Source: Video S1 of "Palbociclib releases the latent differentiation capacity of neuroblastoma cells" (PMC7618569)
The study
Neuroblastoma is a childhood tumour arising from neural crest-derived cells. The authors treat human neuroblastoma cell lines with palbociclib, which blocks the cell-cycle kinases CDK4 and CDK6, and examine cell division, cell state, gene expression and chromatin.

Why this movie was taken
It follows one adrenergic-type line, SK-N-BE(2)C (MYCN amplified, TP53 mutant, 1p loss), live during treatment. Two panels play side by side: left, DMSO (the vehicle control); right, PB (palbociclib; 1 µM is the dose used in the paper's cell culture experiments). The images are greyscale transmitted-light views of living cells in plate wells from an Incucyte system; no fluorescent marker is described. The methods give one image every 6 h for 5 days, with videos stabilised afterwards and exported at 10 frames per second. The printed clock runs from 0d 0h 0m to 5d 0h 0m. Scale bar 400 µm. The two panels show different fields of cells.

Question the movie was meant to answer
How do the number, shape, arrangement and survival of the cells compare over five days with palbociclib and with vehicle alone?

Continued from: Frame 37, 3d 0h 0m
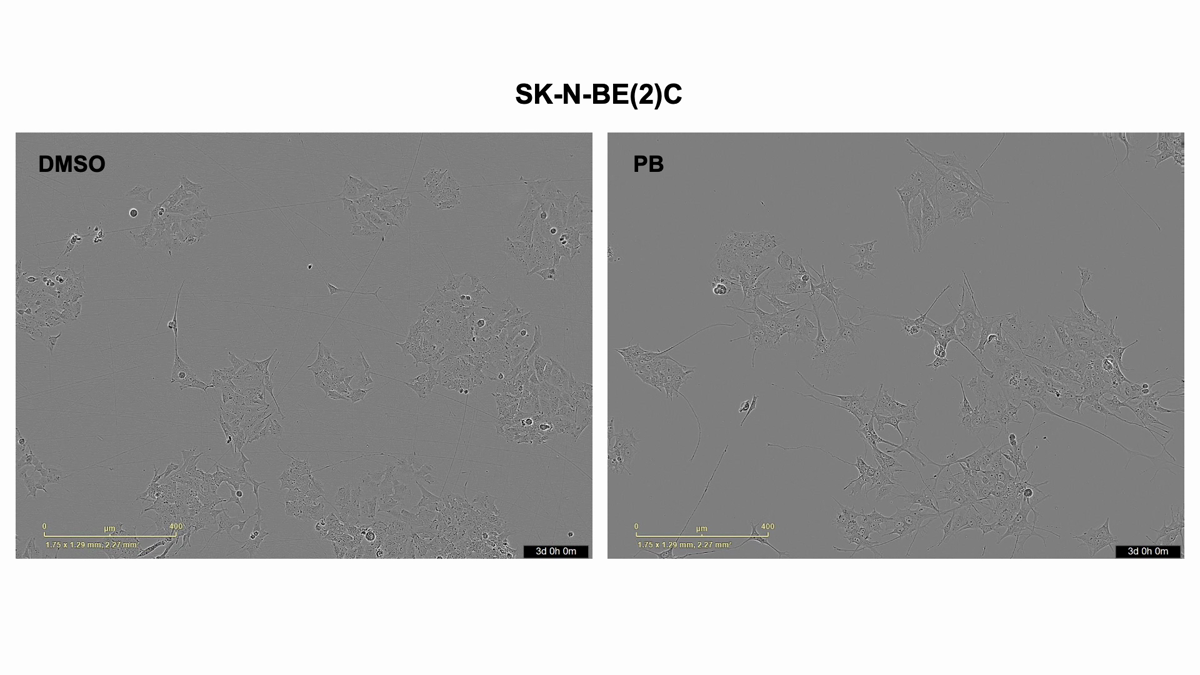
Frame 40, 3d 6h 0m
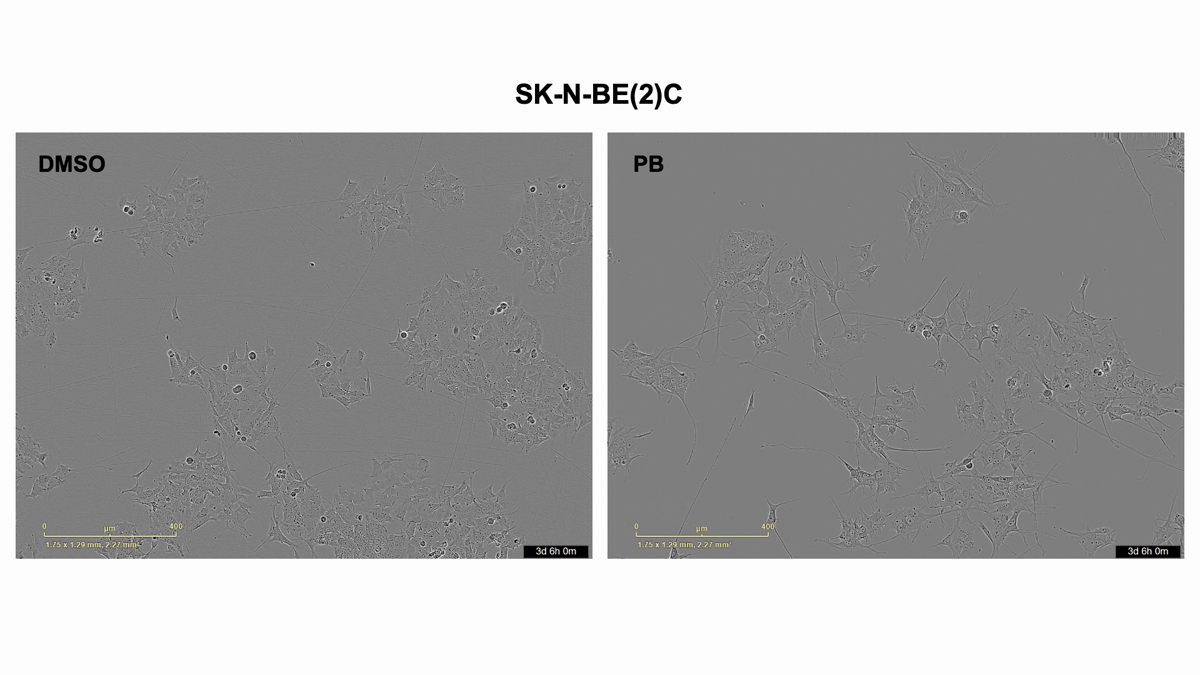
Vehicle cells are entering mitosis again, now in the central group: about half a dozen round cells dot a sheet that was almost entirely flat at 72 h, and another appears in the small group beside it. The large right-hand colony swaps earlier round cells for new ones elsewhere, as expected of asynchronous cycling. A tight cluster of round cells also sits at the top of the patch, where pointed cells now bridge to the central group. The forked cell has gone from its site, so migration, detachment or death are all possible.

Palbociclib-treated cells are instead loosening and elongating. Slender cells and long processes now extend from the upper-left island toward both the left-hand and merged islands, probably through cytoskeletal remodelling as cycling slows, though migration could do the same. The refractile cluster beside that island is gone, by respreading or detachment. At the isolated site the refractile body has disappeared and the thin spindle remains, so one cell there survived while its partner probably died or detached, unless the two have merged into one. A few round cells remain elsewhere, so arrest is still partial.

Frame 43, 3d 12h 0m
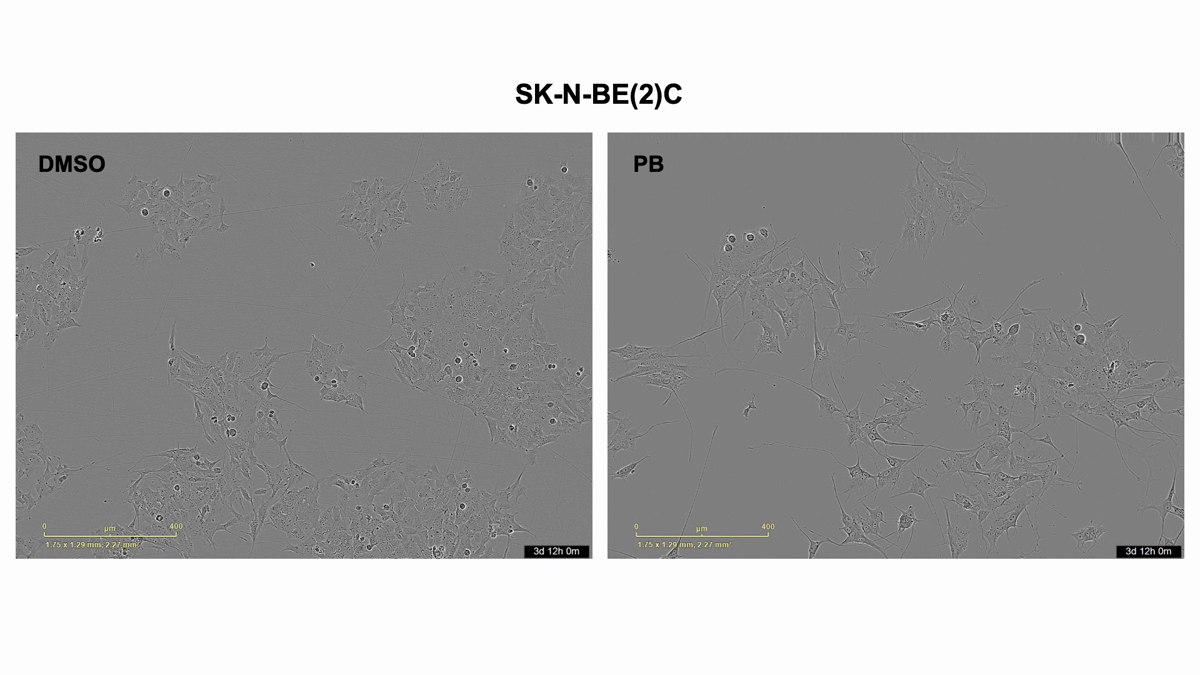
Vehicle cells are turning repeated division into a nearly continuous sheet across the lower and right parts of the field. Most of the central group's upper round cells have flattened, and the cluster at the top of the patch has given way to spread, pointed cells, favouring completed mitosis over death. About ten new round cells, some in touching pairs that may be fresh daughters, dot the large right-hand colony. That colony now meets the one above it, while the central group reaches a process to the small group beside it.

Palbociclib-treated cells still leave much open ground and continue to elongate. One isolated group gives a clean view of this: it held four nuclei at 36 h and still holds four, now pulled apart into two pairs with short pointed processes, so its cells have changed shape without adding to their number. Left-hand island cells are drawn into slender, roughly parallel forms, and long processes persist below the upper-left island, increasingly suggesting a sustained shape change, though not proving differentiation. Four round cells newly sit along that island's upper edge; they could be dividing, loosening or newly settled. The round cell in the top group is gone, leaving flat cells. The isolated spindle has shortened and put out several points, as a living, motile cell would.

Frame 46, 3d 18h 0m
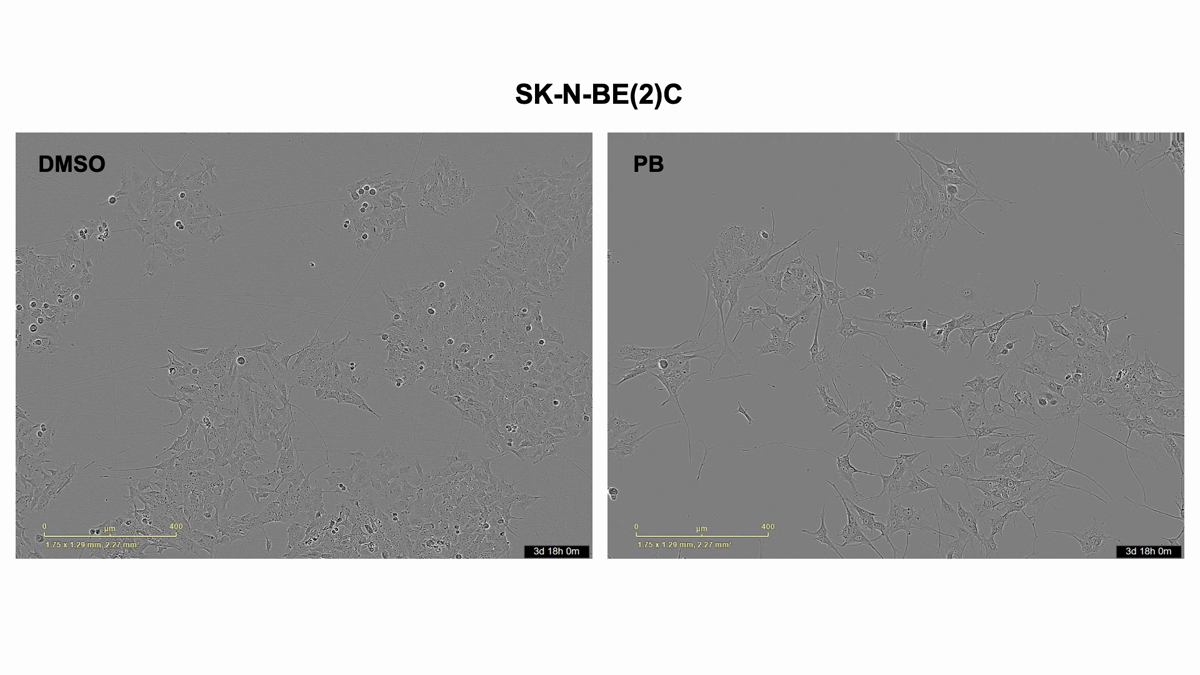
Vehicle cells are starting another wave of mitosis in colonies that were quiet 6 h ago, while earlier round cells rejoin the sheet. About eight round cells, some touching, appear in the previously flat uppermost island, and a similar number in the leftmost one. The central group has meanwhile flattened almost completely and merged with the small group beside it. Neighbours within an island may share a recent founder, which would keep their cycles loosely aligned, though this is a guess.

Palbociclib-treated cells keep rounding at low frequency. Most round cells along the upper-left island's upper edge are gone, leaving flat cells below, so respreading or detachment are both possible. Single round cells appear in the left-hand island and top group, and a small cluster forms in the merged island. Other cells there stay slender, one drawn into a long straight process, without filling the open ground. Processes from the upper-left island now touch the left-hand island, linking the two. The isolated cell is a spindle again; its repeated extension and shortening point to a small living cell rather than debris.

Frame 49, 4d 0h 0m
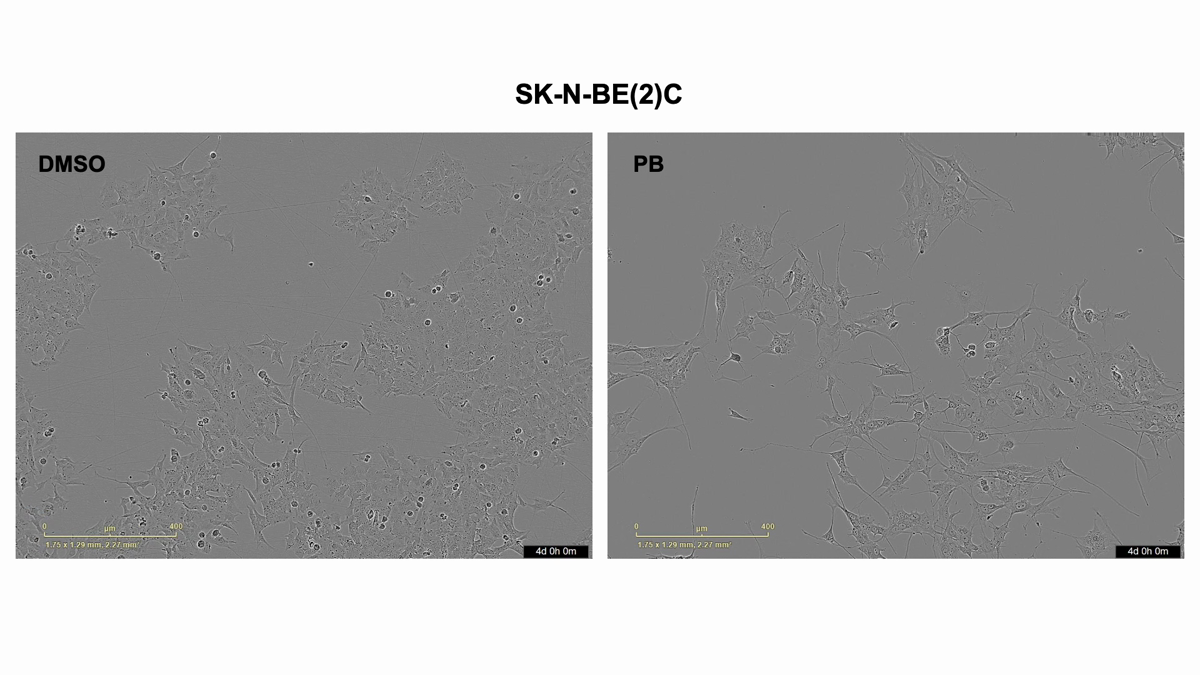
Vehicle cells are completing one wave of mitosis as another begins in the bottom colony. The uppermost island's eight or so round cells have nearly all given way to flat sheet, which now meets the island beside it; this favours respread daughters over mass death. The large right-hand colony has also flattened through much of its interior and joined the bottom colony along its right side. There, well over a dozen round cells, several in touching pairs, suggest that crowding has not yet stopped the cycle.

Palbociclib-treated cells still leave wide gaps but continue to round up occasionally, with small clusters in the merged and lower islands that could be dividing or dying. The left-hand island has lost its round cell and keeps long, roughly parallel cells. Two slender extensions still hang from the upper-left island, one of them joined to the left-hand island, although the fan-like tip seen at 90 h is gone. The thin process from the lower-left cells is still about 300 µm long, more than two days after it first appeared, and the left-hand island's downward process dates from 36 h. Some processes are therefore labile while others last for days, which strengthens the case for neurite-like growth without proving it.

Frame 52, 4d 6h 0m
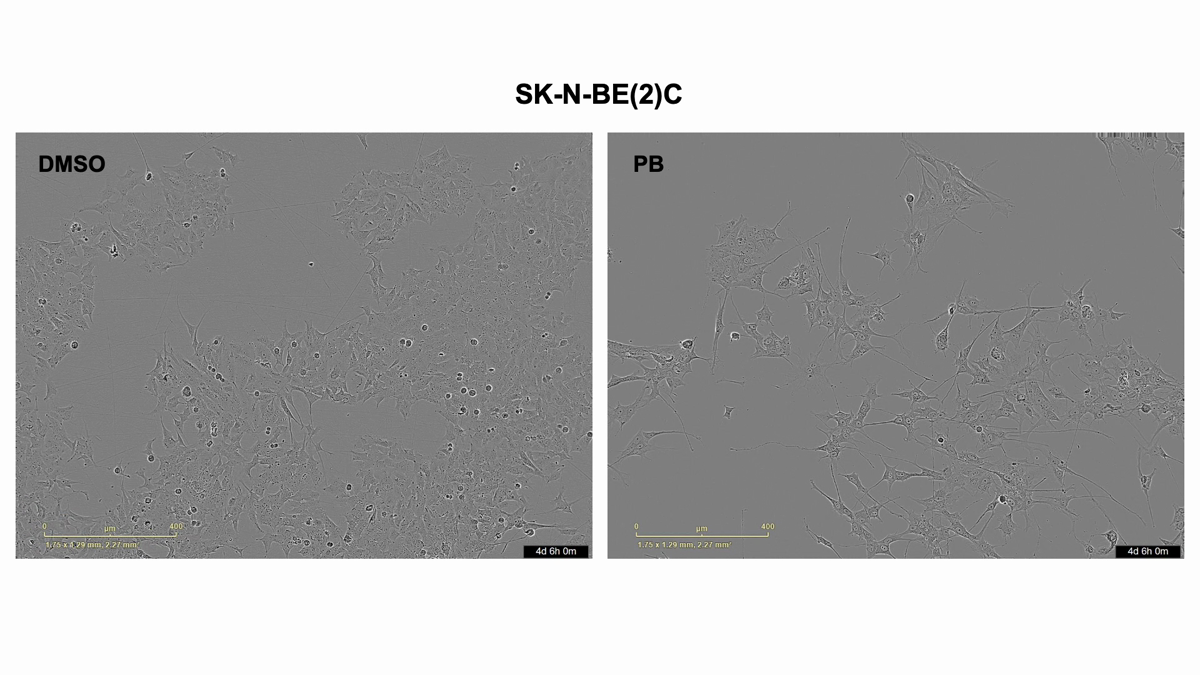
Vehicle cells are still dividing as their colonies fuse. The bottom colony's well over a dozen round cells have thinned out and much of that area is flat sheet, as expected if daughters have respread. Around ten new round cells, several in touching pairs, dot the part of the large right-hand colony that had flattened by 96 h, so even this dense sheet keeps entering mitosis. That colony now forms a broad front with the central group, enclosing a shrinking gap, and pointed cells reach it from the island above.

Palbociclib-treated cells mostly swap one sparse set of round cells for another. The merged island's small cluster has given way to flatter cells, and the lower island's has largely dispersed, by division, respreading or detachment. Single round cells appear in the top and left-hand groups. A cell at the merged island's upper edge, already elongated at 96 h, now stretches a long straight process to its neighbours, and a spindle-shaped cell hangs below the upper-left island, so the elongated state persists. The small isolated cell has shortened into a four-pointed form, again a change of shape in place rather than disintegration.

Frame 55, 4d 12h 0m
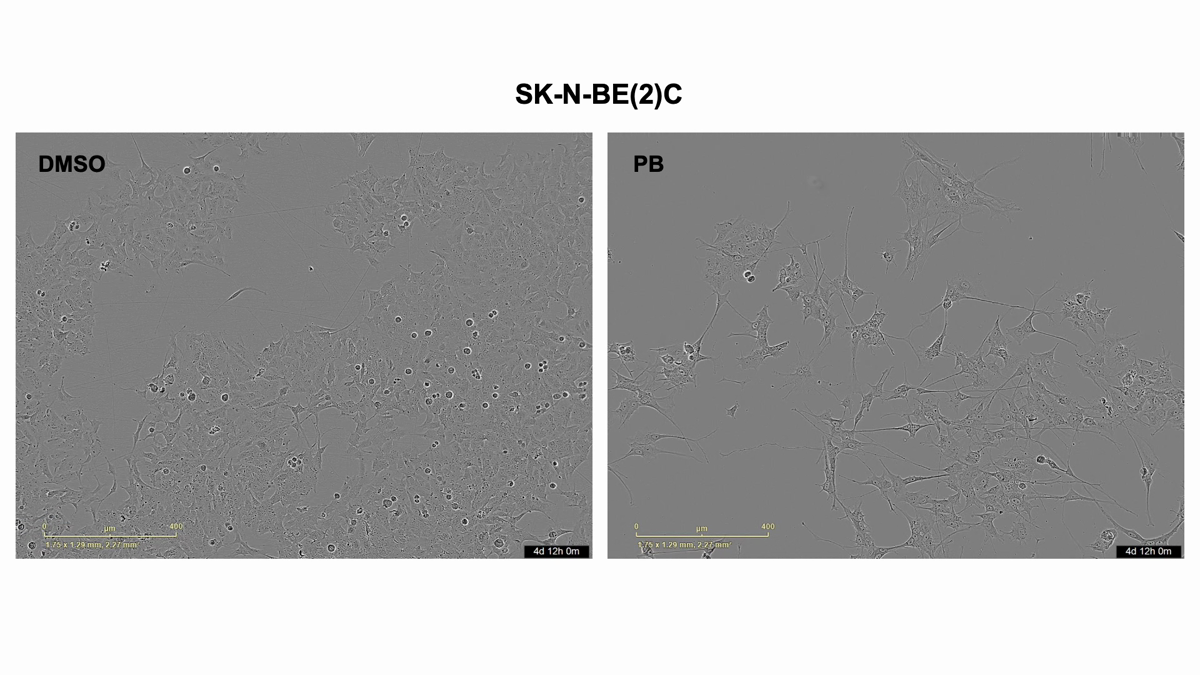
Vehicle cells are filling the enclosed space in their sheet while mitosis intensifies around it. The gap between the central group, the large right-hand colony and the bottom colony loses more than a third of its open area within 6 h and breaks into smaller pieces, faster than division alone would probably allow, so edge cells are probably also spreading and migrating inward. Roughly twice as many round cells now stud the right-hand colony, many as touching pairs that may be fresh daughters. A few form clusters of three or four; these could be neighbouring divisions, abnormal multipolar mitoses or dying fragments. Crowding still has not imposed arrest.

Palbociclib-treated cells keep wide open ground. The top group's round cell has flattened or detached, while a touching round pair in the upper-left island may be a rare division. Several refractile cells appear in the left-hand island, dividing, loosening or dying. The spindle below the upper-left island appears to have become a pointed cell whose long process spans to the left-hand island, and long, roughly parallel cells now stretch across the lower island. The thin process from the lower-left cells remains at its full length, so contacts between treated cells are being both remodelled and maintained.

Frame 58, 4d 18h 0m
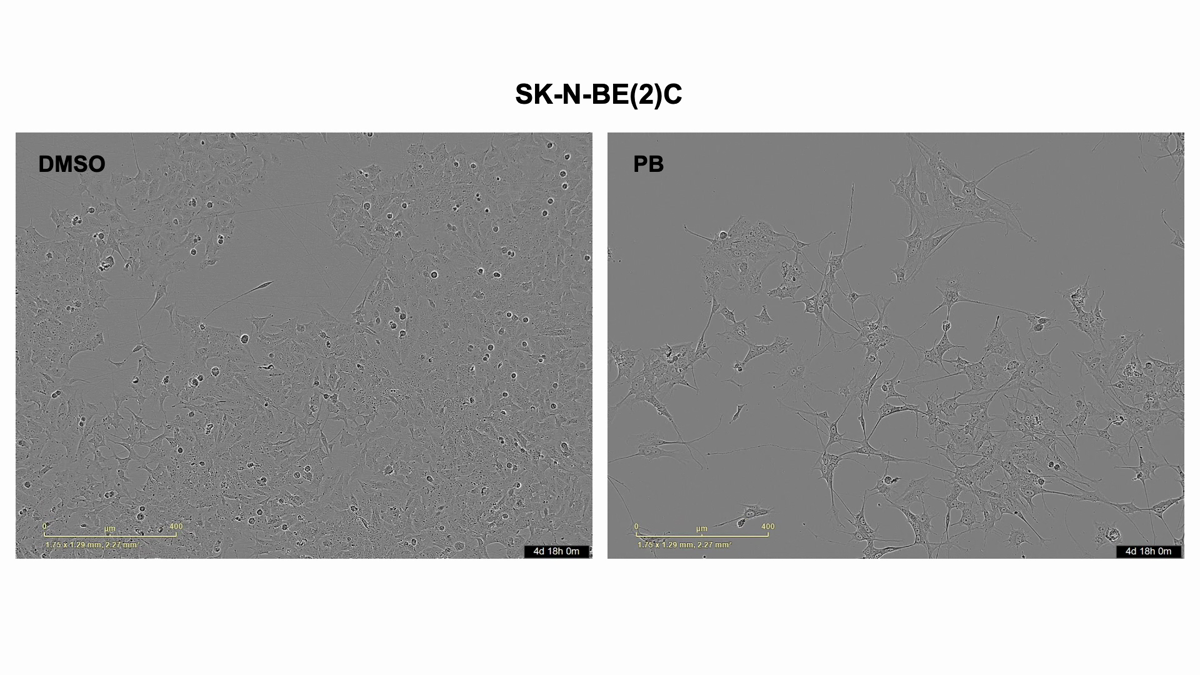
Vehicle cells are finishing the mitotic burst in the right-hand colony while neighbouring regions start their own. Most of the round cells studding that colony have given way to flat sheet, and the clusters of three or four have largely dispersed, which favours neighbouring divisions over dying fragments. New round cells now dot the upper-right region and the leftmost islands. The island above has broadly joined the right-hand colony, leaving the upper gap as the main open space, where a spindle-shaped cell has turned and trails a long process, probably migrating.

Palbociclib-treated cells are rearranging without filling their ground. The long, parallel cells of the lower island have drawn into curved strands around newly opened spaces, probably through contractile tension and altered adhesion. A round pair now sits near the site of a single round cell there, possibly a rare division. The upper-left pair is gone and the left-hand island has mostly flattened, so widespread death remains unlikely.

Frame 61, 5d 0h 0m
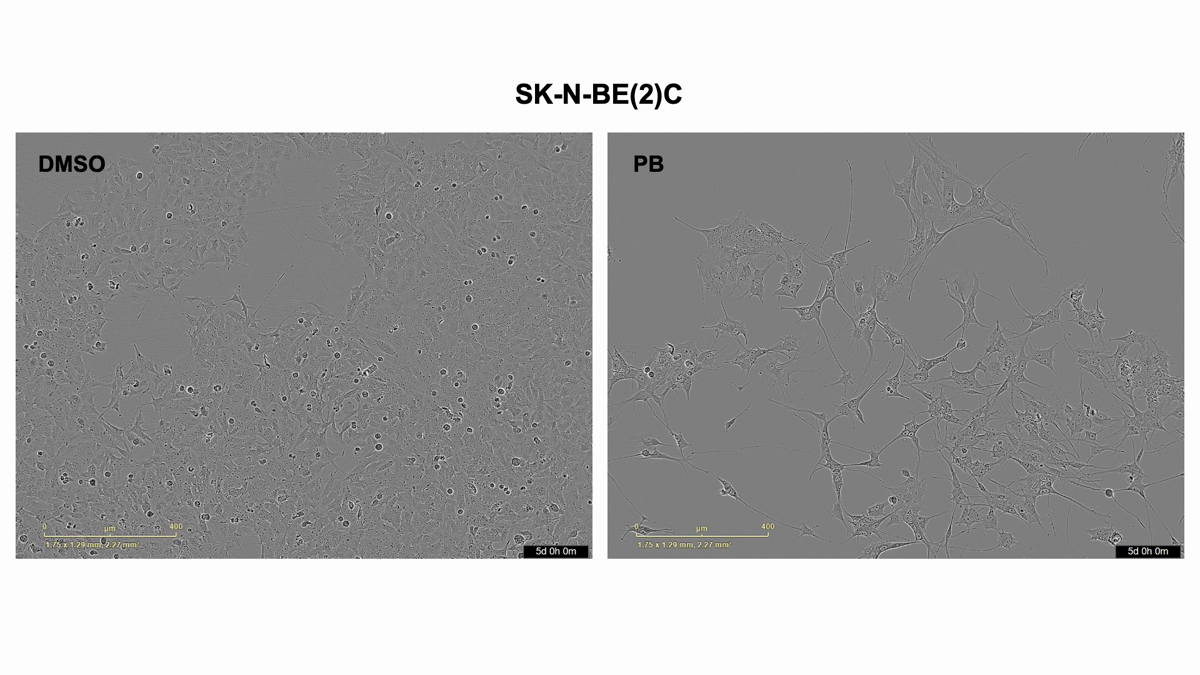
Vehicle cells are still dividing in a nearly confluent sheet that covers roughly four-fifths of the field, over nine times its starting cover. A new crop of round cells, some in touching pairs, spans the central region and the ground where the enclosed gap closed, while many earlier ones in the upper-right region have flattened. Some small dark bodies could be dying cells. Edge cells still reach into the upper gap, where the spindle is replaced by a thin process anchored at the sheet margin, perhaps the same cell rejoining it.

Palbociclib-treated cells cover only about two-fifths, some three times their start, although their field began with larger islands; that favours sustained but incomplete G1 arrest. The lower island's round pair and neighbouring round cell are gone, by respreading or detachment, while refractile cells gather in the left-hand island. The thin process that first left the lower-left cells at 42 h is now about 400 µm long and reaches another cell group, as a growing neurite would. Most cells remain attached, so reduced proliferation explains the contrast better than mass death. In other work on this line, palbociclib lowered RB phosphorylation and raised the neuronal marker βIII-tubulin (PMC12553970); this movie alone carries no marker to prove either.

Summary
SK-N-BE(2)C cells normally pass G1 when CDK4/6 helps inactivate RB, and MYCN amplification adds to that drive. Palbociclib should hold RB-competent cells in G1 without directly killing them; in other work it lowered RB phosphorylation in this line (PMC12553970). Both cultures start as sparse, compact islands, the treated ones larger. Over the first day both expand their cover equally, about 1.4-fold, as expected if cells past G1 finish dividing. By 1d 18h vehicle cells round up in clusters that later flatten into larger sheets, probably repeated mitosis and respreading. Vehicle cover overtakes treated cover at about 2d 12h; vehicle islands are still compact with open ground at 3d, fuse around 4d, and are nearly confluent by 5d, with many round cells still present.

Treated cells spread, migrate and occasionally round up, so the block looks incomplete, but they never fill their field. Long processes appear from about 1d to 2d. From about 3d the islands loosen, cells become slender, and by 5d they form an open network of cell clusters, strands and processes. Some processes come and go, but others last for days: one grows from about 100 µm at 1d 18h to about 400 µm at 5d and reaches another cell group.

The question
The movie answers partly. It is clear on growth: vehicle cells go from roughly 9% to 80% of the field, whereas treated cells go from 13% to about 40%. Cover mixes cell number with cell size, and cells held in G1 by such drugs can keep enlarging (PMC10912267), so the difference in number may be greater; one isolated treated group holds four nuclei from 1d 12h to 3d 12h. It is also fairly clear on shape and arrangement: vehicle cells stay mostly flat and packed, whereas treated cells become elongated and loosely networked (compare 3d, 4d and 5d). Survival is less certain. Most treated cells stay attached, so mass death is unlikely, but refractile bodies that stay in place for half a day or more in both cultures, including a vehicle island that collapses at 18h, are probably dying or dead rather than mitotic. Detached cells could be missed at 6 h intervals. One field per condition, without markers, cannot prove G1 arrest or differentiation.

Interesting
1. Vehicle cells within an island often round up together while neighbouring islands stay flat (uppermost and leftmost islands, 3d 18h). Recent shared ancestry may keep their cycles aligned, though local signals or chance could also do this. Moderate confidence in the pattern, low in the cause. Test: FUCCI reporters with lineage tracking at 10 min intervals.

2. Treated islands disperse into strands even though vehicle islands at 3d, also surrounded by open ground, stay compact. Low density alone therefore seems insufficient; weakened cell adhesion, contractility or a neurite programme could contribute, and the days-long processes favour the last. Moderate confidence. Test: density-matched cultures, cadherin and βIII-tubulin staining, and myosin inhibition.

3. A few treated cells keep rounding through 5d. They could be cells escaping through CDK2, cells with incomplete CDK4/6 block, or dying cells. One isolated cell that rounds at 2d 12h leaves a small living spindle and a refractile body that vanishes, which could be a failed division. Low confidence. Test: EdU, phospho-RB and cleaved caspase-3 staining, live CDK2 reporters, and drug washout to see whether shape and growth revert.

